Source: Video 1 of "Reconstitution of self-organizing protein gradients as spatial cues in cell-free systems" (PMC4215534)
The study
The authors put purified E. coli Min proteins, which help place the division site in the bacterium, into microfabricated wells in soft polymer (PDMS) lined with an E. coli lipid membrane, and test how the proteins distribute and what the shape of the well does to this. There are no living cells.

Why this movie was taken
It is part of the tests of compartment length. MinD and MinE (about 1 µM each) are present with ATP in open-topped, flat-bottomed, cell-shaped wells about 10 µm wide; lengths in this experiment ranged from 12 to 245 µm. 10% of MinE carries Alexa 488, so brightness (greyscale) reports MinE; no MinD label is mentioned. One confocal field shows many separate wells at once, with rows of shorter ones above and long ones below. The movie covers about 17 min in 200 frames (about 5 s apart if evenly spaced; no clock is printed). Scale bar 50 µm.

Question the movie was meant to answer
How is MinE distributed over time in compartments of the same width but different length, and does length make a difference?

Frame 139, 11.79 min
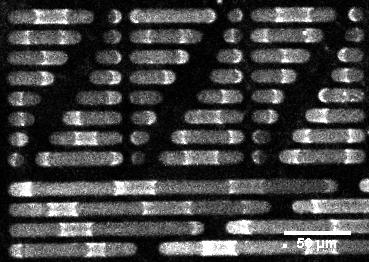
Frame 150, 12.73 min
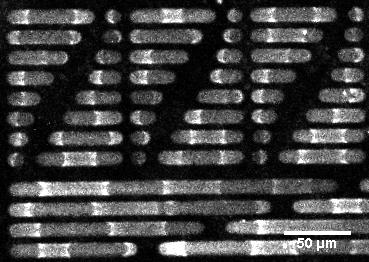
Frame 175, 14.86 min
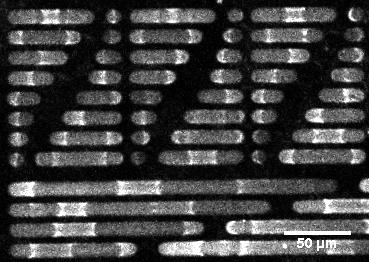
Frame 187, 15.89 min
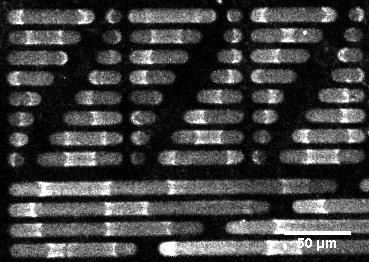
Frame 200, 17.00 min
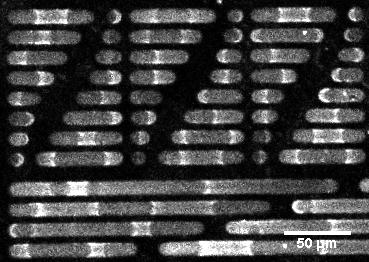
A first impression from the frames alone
Standing MinE oscillation and travelling fronts coexist in one compartment after a late switch. Seen: for about 13 min this well swapped zones that closed from both borders. From about 14 min the far domain kept only a sharp near border, which moved to the far pole at about 0.35-0.5 µm/s. A second front followed about 90 µm behind, while the near half still closed a zone from both sides. Length and width did not change, so geometry alone does not fix standing versus travelling behaviour. The time implied by 90 µm at 0.35-0.5 µm/s (about 3-4 min) is close to or above the local oscillation period near 3 min, so the fronts may be the same local oscillators with a steady phase lag. Inference: protein shortage or phase drift at the faint end releases the standing pattern. A new finite-length selection regime is possible, but only one well shows it.

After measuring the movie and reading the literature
Standing protein waves start travelling in long wells
In a few long artificial wells, bacterial Min proteins that first flip back and forth in place slowly become lopsided, until part of the pattern runs one way along the well while another part still flips.

Not tested: buffer depth, flow, membrane quality and focus (the focus check failed). The cause below is inference.

MinD and MinE divide a long narrow well into zones that take turns: MinE gathers at both borders of a zone and the borders close toward its centre. The first reader saw this give way, late in the longest well, to fronts running one way. That is real. After dividing out the brightness gradient, the 243 µm well is a chequerboard until about frame 160. One front then crosses from about 156 to 237 µm at 0.51 µm/s, accelerating, and a second follows 84-95 µm behind, while the near part still closes zones from both sides. Drift and repeated frames do not explain it.

Three details change the story. In this well it is gradual: far borders fade over three cycles, and a weak one, near the noise, stays at 222 µm. It is not confined to one well: 3 of 7 long or cut-off wells show a one-way front beside standing zones, but only 2 of 7 show successive fronts, and only 1 of 4 wells seen whole has a completed run. The third, 194 µm long, has one unfinished front in the opposite direction. The front is not a new object: speed times period (178 s) is 91 µm, about two zones. A phase lag among local oscillators and a self-carrying wave fit equally.

Why it happens is open. Periods lengthen in 11 of 11 wells measured, which the authors blame on evaporation. A drift in preferred wavelength or concentration could destabilise a many-zone wave. Against this, wells that never switch slow too, one by about the same fraction, and less buffer should by the paper's own comparison favour standing waves. The faint-end idea is weakened: the gradient exists from the start, and one front of three leaves the faint end. Imperfections may set where it begins. Length and width did not change, so geometry alone does not fix the behaviour in these wells.

The paper classes all long wells as oscillating and, in what I read, mentions travelling waves only before buffer removal. The kind of event is known: mixed patterns in filamentous cells (nearest), standing turning into travelling waves in droplets, travelling waves in long cells, coexistence in simulations and alternating modes with a MinE mutant. Left as new is a slow, local change in wild-type wells of fixed size, from one field of one movie. The other four movies neither repeat nor test it well.

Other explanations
1. Protein shortage at the faint end (about 20% as main cause). For: in A and B the change is in the faint half; mean MinE signal falls along A from about 160 to 79 and along F from 182 to 113. Against: A's gradient is there from the first 60 frames and hardly changes; fronts run toward the faint end in A and F (2 of 3) but away from it in B (1 of 3). Not tested by adding protein.

2. Local membrane or surface defect, or uneven depth, pinning borders (about 15% as main cause; may set where it begins). For: near-vertical borders at about 222 µm in A and at 107 and 140 µm in B. Against: earlier cycles cross most of these places. Membrane was not imaged.

3. Slow flow along the well (about 10%). Against: directions differ between neighbours A and B. Flow was not measured.

4. Display or dimness artefact (about 5%). For: far-half amplitude falls, and a weak remnant persists at 222 µm. Against: the near border stays at about 1.3-1.55 of local mean as it moves, and the far border was recovered at the same place in earlier cycles.

5. Local oscillators with a steady phase lag: not separable from a true wave, since both give speed = wavelength/period.

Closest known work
NEAREST: PMC12263437 (Nat Phys 2025, opened, passages). Filamentous E. coli with standing, travelling and mixed patterns, gradual crossover with MinE/MinD ratio, inhomogeneity named as a source of mixtures. Same mixed state. Left as new: it arising over time in wild-type purified proteins in a well of fixed size.

PMC9177070 (2022, opened, passages): standing becomes travelling over time in droplets, with hysteresis. Same direction in time; differs in being spherical and without coexistence along an axis.

PMC3854456 (2013, opened, passages): travelling waves predicted and seen in long cells, and predicted near critical lengths in growing systems. Differs: concentration or length varied.

PMC8175580 (2021, opened, passages): bulk height selects the mode; simulations show travelling and standing waves coexisting and changing over time. Differs: laterally wide chambers.

PMC5217063 (2016, opened, passages): travelling waves prevail in large, long closed chambers. No time switch in what I read.

PMC5473585 (2017, opened, passages): similar PDMS wells; a MinE mutant gives travelling waves and occasional alternation in one well. Differs: mutant, 35 µm wells.

PMC4923923 (2016, opened, passages): multistability and rare transitions in shaped cells.

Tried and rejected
Dimness and display scaling: mostly rejected by per-position normalisation, but far-half amplitude does fall. Drift and repeated frames: none found. Direction index on 50-frame windows: too noisy below about 0.5-0.7, used only as support. Automatic ridge lengths: falsely join zones, so kymographs and direct tracking were used. Peak-to-peak periods near borders mix two closings, so whole-well spectral periods are quoted. Period lengthening as the discriminating cause: rejected, as it occurs in 11 of 11 wells measured, switched or not. Length alone as trigger: not supported, since F changes early while G, with at least 155 µm in view, makes no sustained switch; G is partly hidden by the scale bar and label. Focus check: failed, not repeated.

